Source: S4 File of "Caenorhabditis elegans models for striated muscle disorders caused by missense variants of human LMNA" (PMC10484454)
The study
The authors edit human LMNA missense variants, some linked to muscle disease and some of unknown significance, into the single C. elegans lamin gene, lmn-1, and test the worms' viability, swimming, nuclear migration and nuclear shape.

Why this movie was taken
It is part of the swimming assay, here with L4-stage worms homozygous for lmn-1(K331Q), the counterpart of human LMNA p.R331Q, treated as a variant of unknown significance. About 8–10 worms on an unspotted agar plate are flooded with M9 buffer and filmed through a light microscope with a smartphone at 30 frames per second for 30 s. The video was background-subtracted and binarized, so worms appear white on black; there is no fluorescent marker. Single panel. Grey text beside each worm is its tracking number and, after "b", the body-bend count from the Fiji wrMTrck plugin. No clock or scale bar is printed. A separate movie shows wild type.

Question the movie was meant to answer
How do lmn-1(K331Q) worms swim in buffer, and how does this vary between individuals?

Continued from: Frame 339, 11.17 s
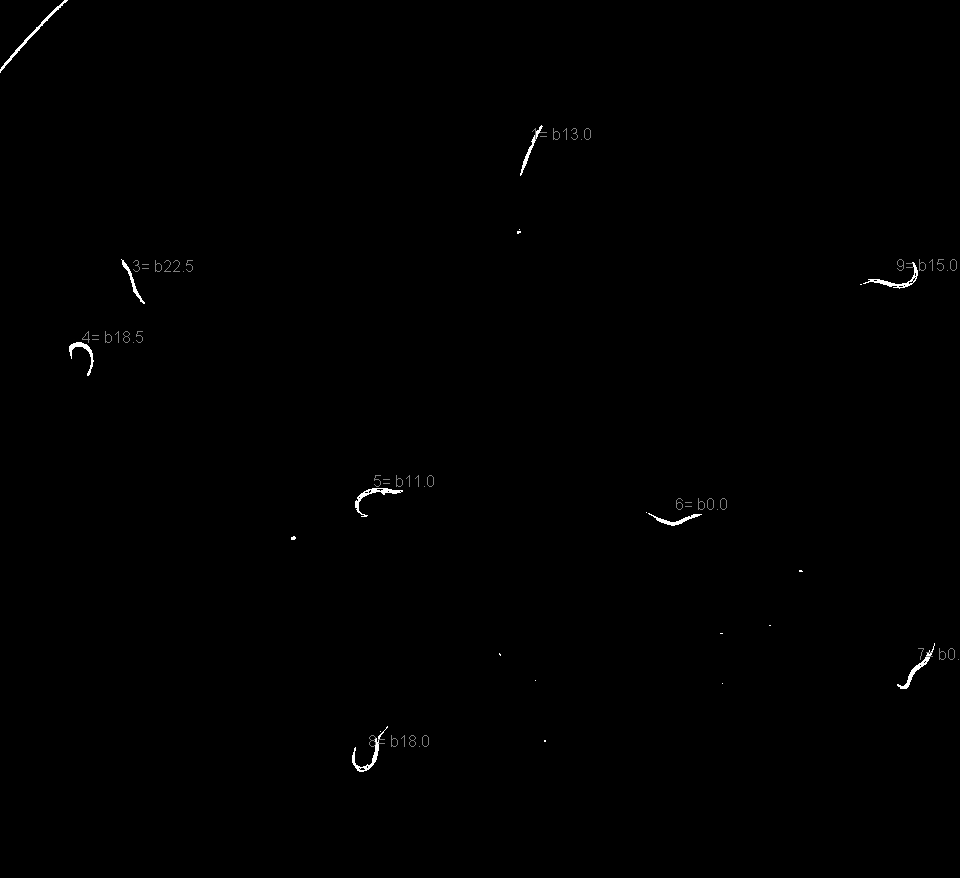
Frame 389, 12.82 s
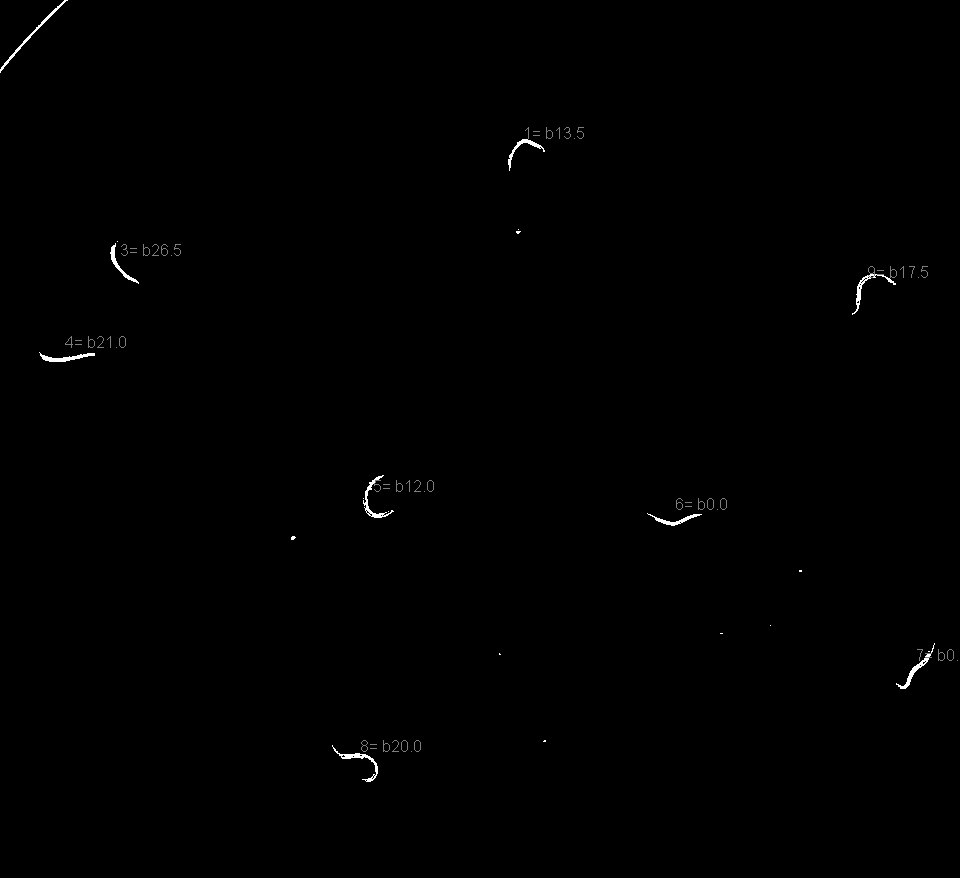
The swimmers' motor circuits diverge further. Worm 3 is the steadiest: its count rises by four, and its bend recurs every 0.46 s (about 2.2 cycles per second) to both sides, so its neuromuscular system shows no fatigue. It bends through only about half the total angle of worms 4 and 8, so a high count need not mean large strokes.

Worm 1 manages only half a cycle: one end stays hooked from 11.43 to 12.26 s, loosens into a shallow S at 12.56 s and bends to the same side again at 12.82 s. The arch then lies near mid-body, which weakens my idea that bends fail to spread. Prolonged one-sided drive fits better.

Worm 5 relapses into a coil at 11.43–11.83 s, is opening at 11.99 s and extends by about 12.3 s, so such episodes still recur and reverse. Worm 4 resumes switching, but its bends are deep on one side, nearly a ring at 12.5 s, and shallower on the other, suggesting unequal drive. Worm 8 keeps its slow 1.2 per second with deep bends both ways; worm 9 averages 1.5. Worms 6 and 7 remain motionless.

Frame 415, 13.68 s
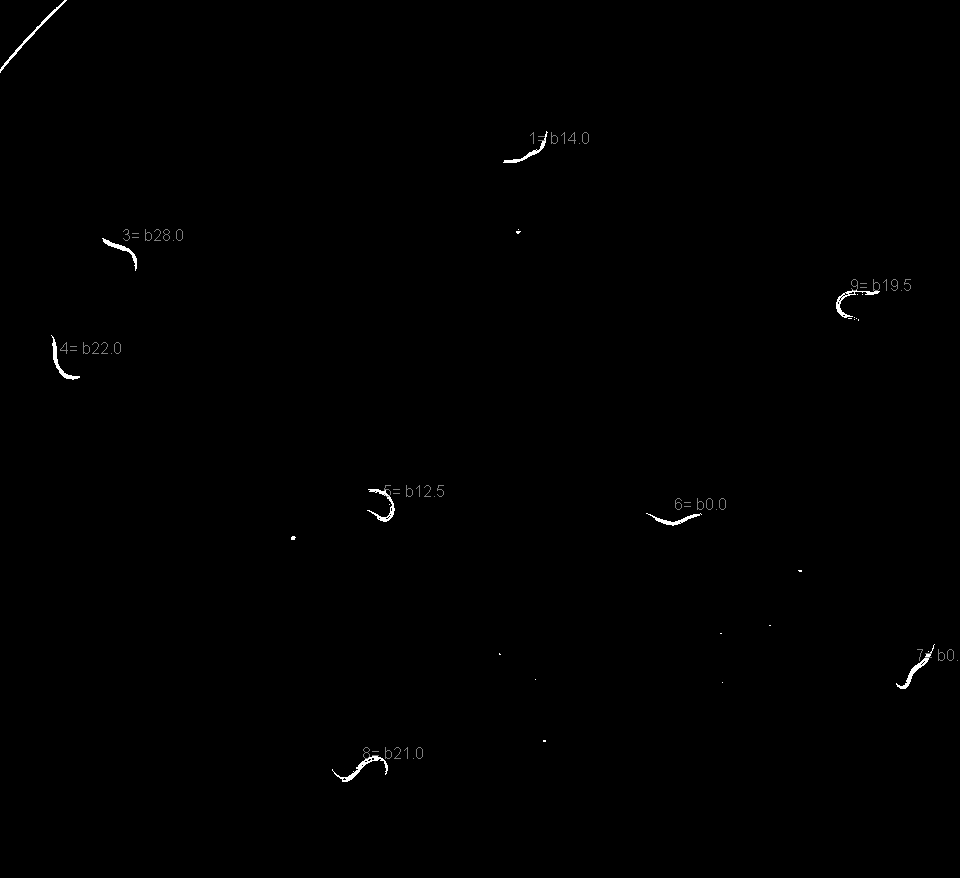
Worm 1's prolonged one-sided drive finally yields: its bend tightens into a horseshoe by 13.12 s, opens by 13.38 s and gives way to a shallow opposite bend at 13.55–13.68 s. Delayed side-switching, rather than an inability to contract the other side, still explains its half cycle in 0.86 s.

Worm 5 shows a bend travelling along its body. Its C opens by 13.12 s, then an opposite hook forms near one end and deepens into a mid-body C held to 13.68 s. Both sides thus contract strongly and curvature can spread, but the held bend again limits it to half a cycle.

Worm 4's favoured side has switched. Its deep cup at 12.95–13.12 s returns at 13.55 s, with only a shallower reverse bend between, but this is the side that bent less a second earlier. That argues against a fixed weakness of one side and fits a changing motor bias, as in a turn. Worm 9 repeats similar curves every 0.43 s (2.3 per second), recovering from its slowdown without fatigue. Worm 3 alternates at about 2 and worm 8 at 1.2; worms 6 and 7 remain motionless.

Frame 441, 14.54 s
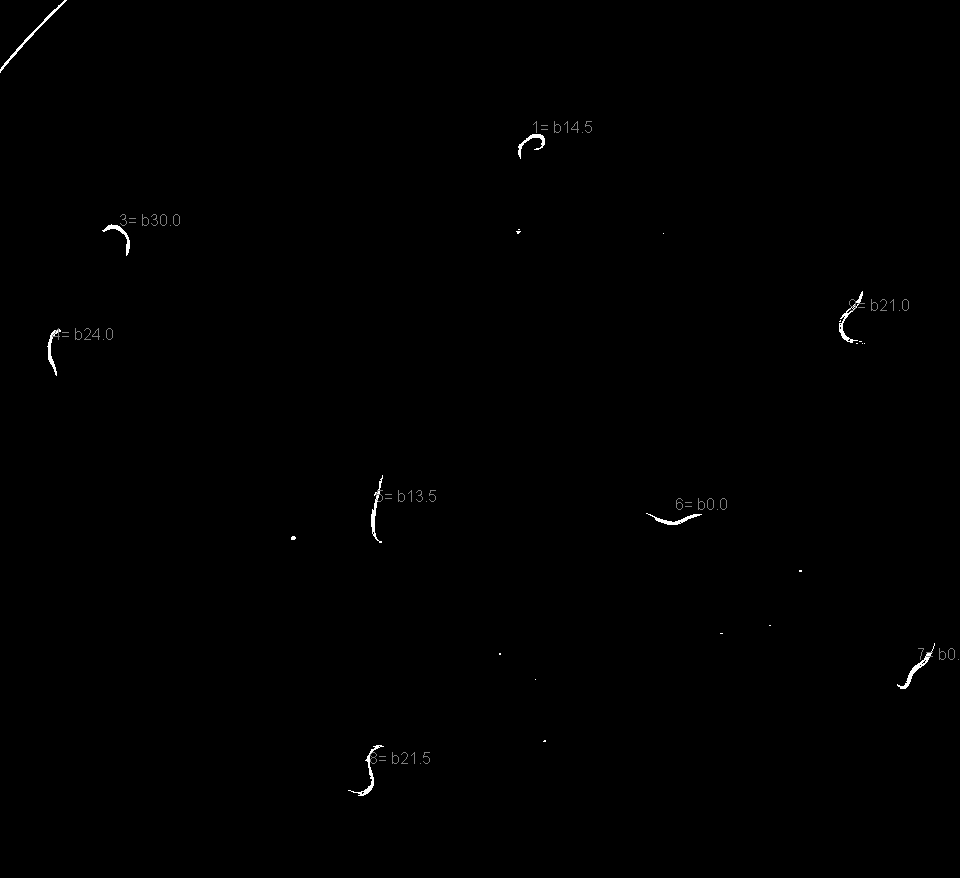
Worm 1 falls back into prolonged one-sided drive after its brief reversal. It is nearly straight at 13.81 s, hooks tightly at one end by 13.98 s, toward its recently favoured side, and barely changes through 14.54 s, gaining only half a cycle. Holding such a tight bend requires strong curvature, so delayed side-switching still fits better than weakness.

Worm 8 shows its slow rhythm as a travelling wave: a bend spreads from one end toward the other while the opposite bend forms behind it at 13.98–14.11 s and reaches mid-body by 14.41 s. Equivalent opposite phases lie about 0.43 s apart, so the oscillator still runs near 1.2 per second, although the count rises by only 0.5.

Worm 3 holds 2.2 per second with clear arcs to both sides. Worm 4 runs at about 1.8, still cupping more deeply to its newly favoured side. Worm 5 swaps sides by 13.98 s, then stays bowed that way, relaxing without reversing. Worm 9 keeps its rhythm of about 2.2, though half-count steps make this short interval look slower; worms 6 and 7 remain motionless.

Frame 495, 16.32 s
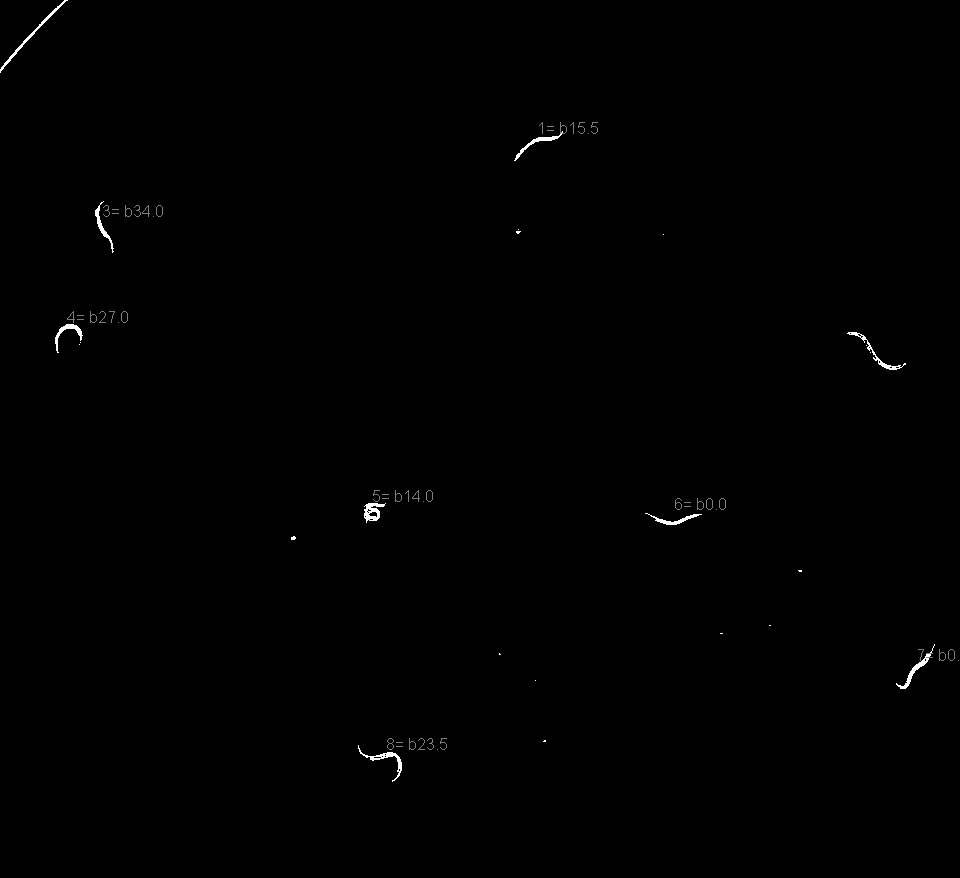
Worm 5 enters its longest one-sided contraction so far. A hook forms at one end by 14.83 s, then successive body regions join the spiral until nearly the whole animal is a compact coil at 16.32 s. This winding takes about 1.5 s, against the quarter-second of an ordinary stroke, while the count gains only 0.5. Muscle along most of the body still shortens strongly, so sustained motor drive without side-switching is likelier than weakness; deep turning remains possible.

Worm 4 alternates at 1.7 cycles per second but still favours one side: its C-bends turn through roughly 190° one way and only about 100° the other. Since the opposite side led at 11–12.5 s, this looks like a motor bias lasting a few seconds. Worm 3 holds 2.2 without fatigue. Worm 8's bend sequence repeats after about 0.9 s (1.1 per second), its slow oscillator still regular.

Worm 1 opens its hook by 15.43 s but hooks the same way again at 16.02 s, with no deep opposite bend seen: 0.6 per second. Worm 9 reaches 2.2 before tracking drops it after 15.43 s; it keeps bending, so its missing count is not arrest. Worms 6 and 7 remain motionless.

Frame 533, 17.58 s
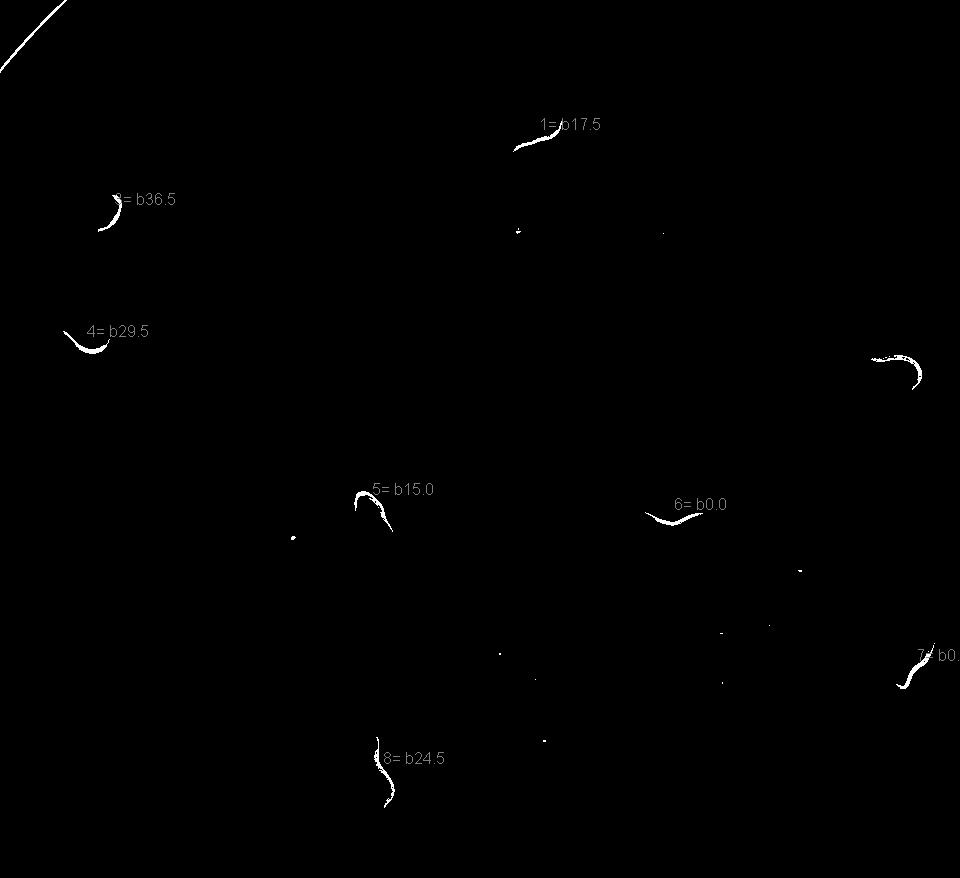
Worm 5's motor circuit releases its long one-sided contraction and restores side-switching. The coil is still closed at 16.52 s, loosens to a hook by 16.75 s and remains a U until 17.15 s; an opposite bend then appears at one end at 17.38 s and spreads into a broad arch by 17.58 s. Even the longest coil is thus reversible, arguing against contracture, although the slow exit adds only one cycle.

Worm 8 coils again after about 11 s without a clear coil: one end curls progressively from 16.75 s, closes by 17.15 s and is extended by 17.58 s, cutting its rate to 0.8 per second. Its slowing now includes an interruption, probably an episodic deep turn.

Worm 1's 1.6 per second is misleading, because 1.5 of its 2.0 cycles accrue by 16.75 s during shallow bends; it then holds a deep arch at 16.95–17.15 s. Worms 3 and 4 keep 2.0, and untracked worm 9 still reverses deep bends about every 0.2 s, without visible fatigue. Worms 6 and 7 remain motionless.

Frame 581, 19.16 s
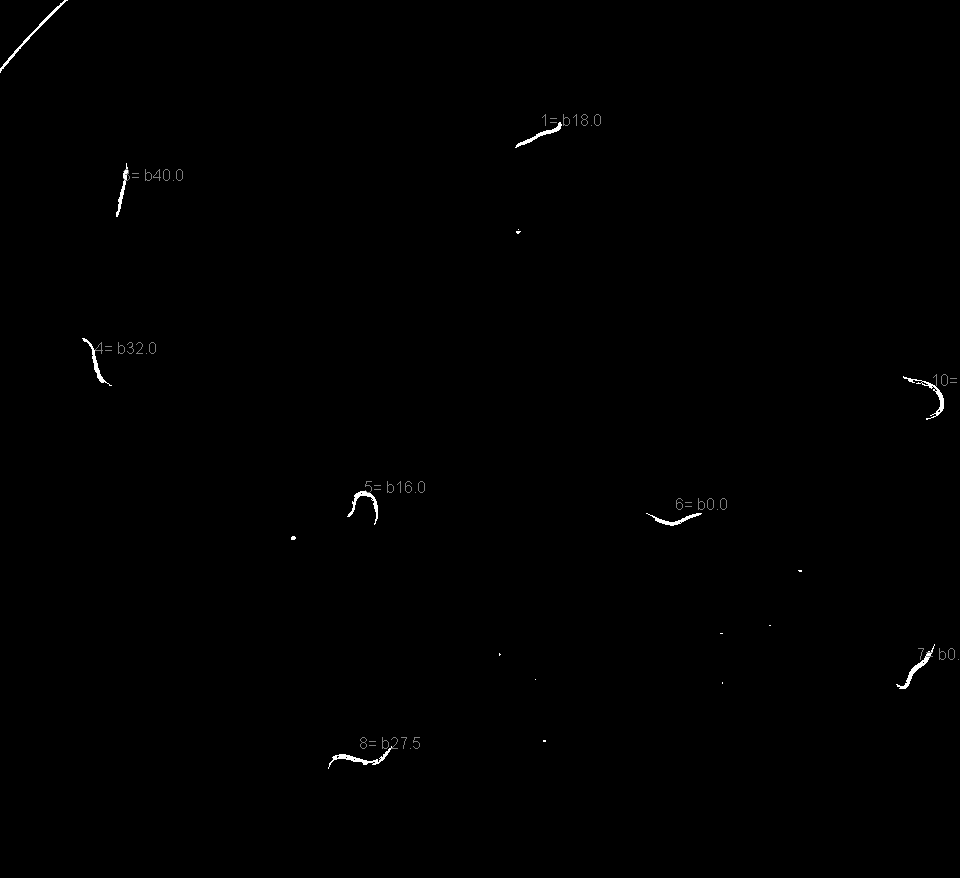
Worm 5 reveals a slow rhythm without any coiling. A bend forms at one end at 17.58 s, reaches mid-body by 17.84 s and moves on as the opposite bend takes over the first end at 18.11–18.37 s. The starting hook returns at 18.90 s, so one travelling-wave cycle takes about 1.3 s. Its slowing therefore does not come only from interruptions, as I suggested earlier: its oscillator period can lengthen too, while muscle on both sides still contracts strongly.

Worm 8 does the reverse, recovering after its coil to 1.9 cycles per second, with deep bends flipping every quarter second at 18.37–18.90 s. Its earlier slow rhythm was thus a reversible motor state, not progressive fatigue.

Worm 1 holds one hook from 18.11 to 18.63 s, then relaxes until nearly straight without a deep reversal, adding only half a cycle. Worms 3 and 4 hold 2.2 and 1.6. "Worm 10" is worm 9 re-identified, still alternating deeply. Worms 6 and 7 remain motionless.

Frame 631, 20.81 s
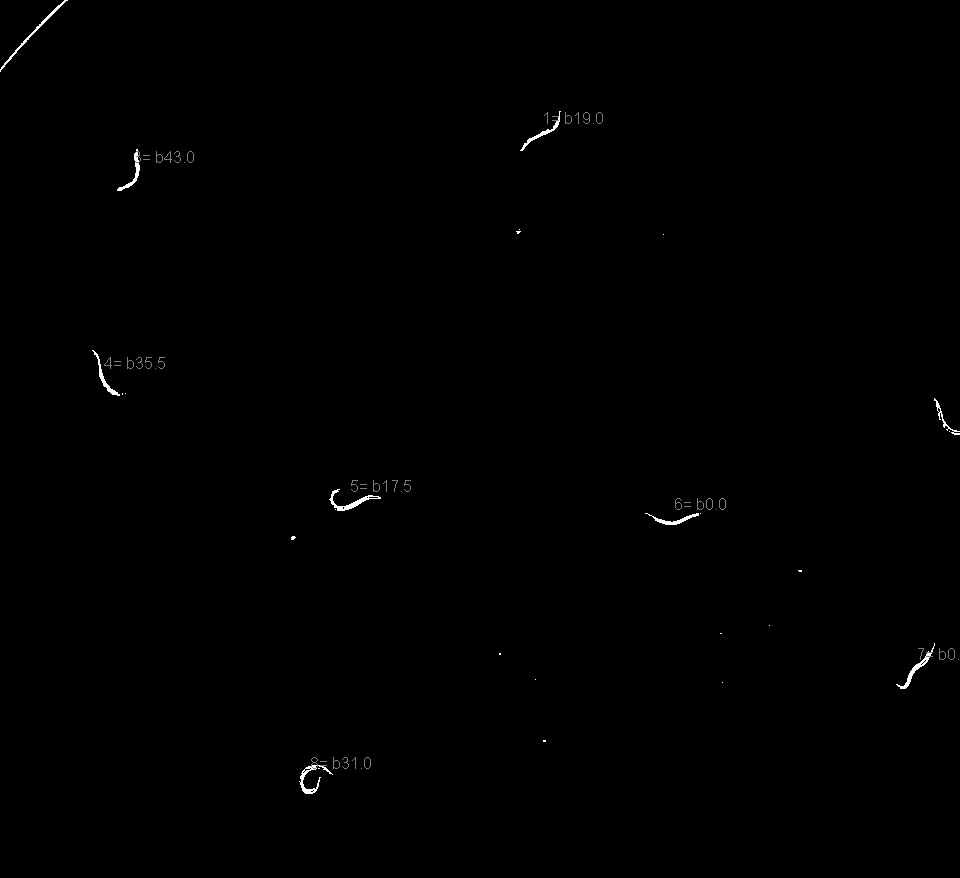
Worm 5's motor circuit stays in its slow travelling-wave mode, now for more than two cycles without a full coil. Each bend starts at the same end: a hook at 19.43 s deepens into a U by 19.72 s as the opposite bend takes over, and nearly the same hook is back at 20.81 s. A cycle of about 1.4 s (0.7 per second) therefore looks like a stable slow oscillator state in which both sides contract strongly.

Worm 1 now reverses fully: an arch deepens and holds at 19.99–20.25 s, then gives way to the opposite end-hook by 20.55 s, regaining the 19.16 s posture after about 1.4 s. Slow alternation may thus explain part of its lag, alongside the delayed switching I emphasised.

Worm 8 alternates near 2 per second and travels more than half a body length before curling almost into a ring at 20.81 s. Worm 3's bends deepen from 19.56 s while its rate stays near 2, and worm 4 keeps about 1.8. Worm 10 keeps bending while swimming partly out of view; worms 6 and 7 remain motionless.

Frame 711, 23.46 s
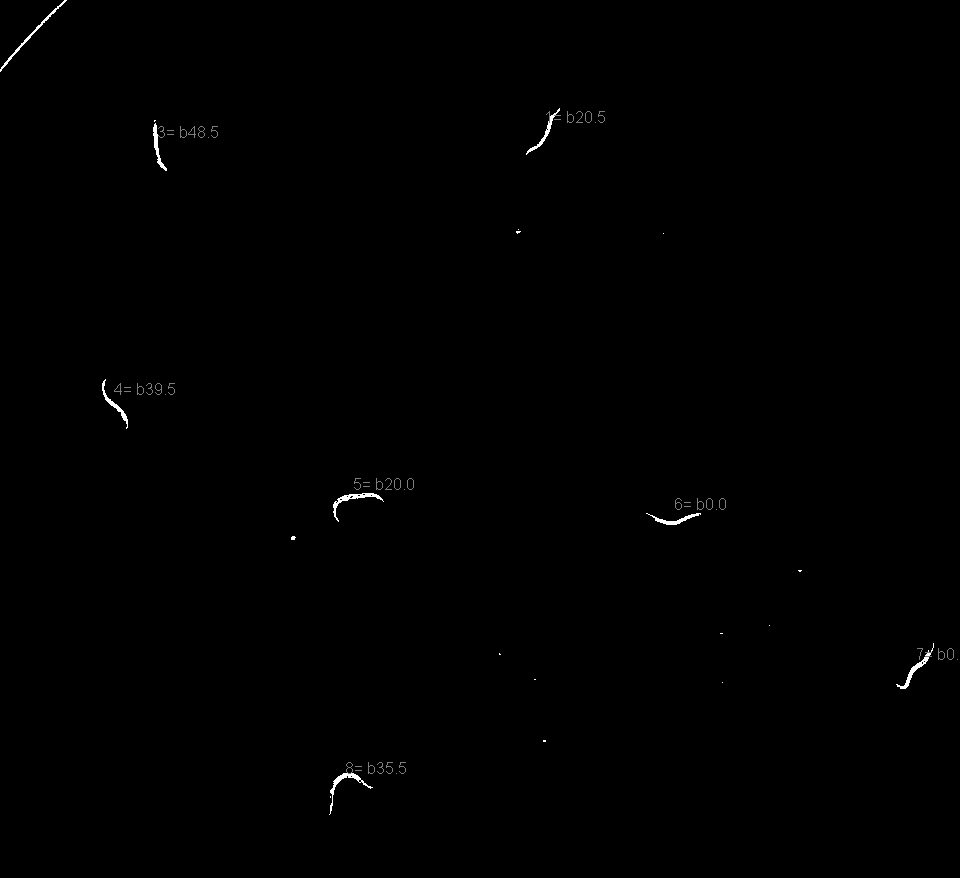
Worm 5's slow travelling-wave mode proves transient, correcting my description of a stable state. One end tightens into a spiral by 21.71 s and the body reopens into a J by 22.14 s and is straight by 22.40 s. It then winds into a tight ring at 22.73–22.86 s, already loosening at 23.03 s, and spreads into an arch by 23.46 s. Wave-like alternation thus passes into deep coiling and back, probably through recurrent turning or prolonged one-sided drive, at 0.9 cycles per second.

Worm 1 repeats an S, an arc and a hook about every 1.4 s. This supports a regular slow oscillator that favours one side, with reversals too shallow for every cycle to be counted (0.6 per second).

Worm 3 shows nearly the same arc every 0.43–0.47 s until 22.57 s while gaining one cycle each time: a steady rate near 2.2 per second, not a held bend. Worm 8 releases its curl by 21.24 s and alternates near 2 per second, curling almost into a ring at 22.67 s but reopening within about 0.2 s, so neither shows fatigue. Worm 4 averages 1.5 with deep bends both ways. Worm 10 swims out of view; worms 6 and 7 remain motionless.

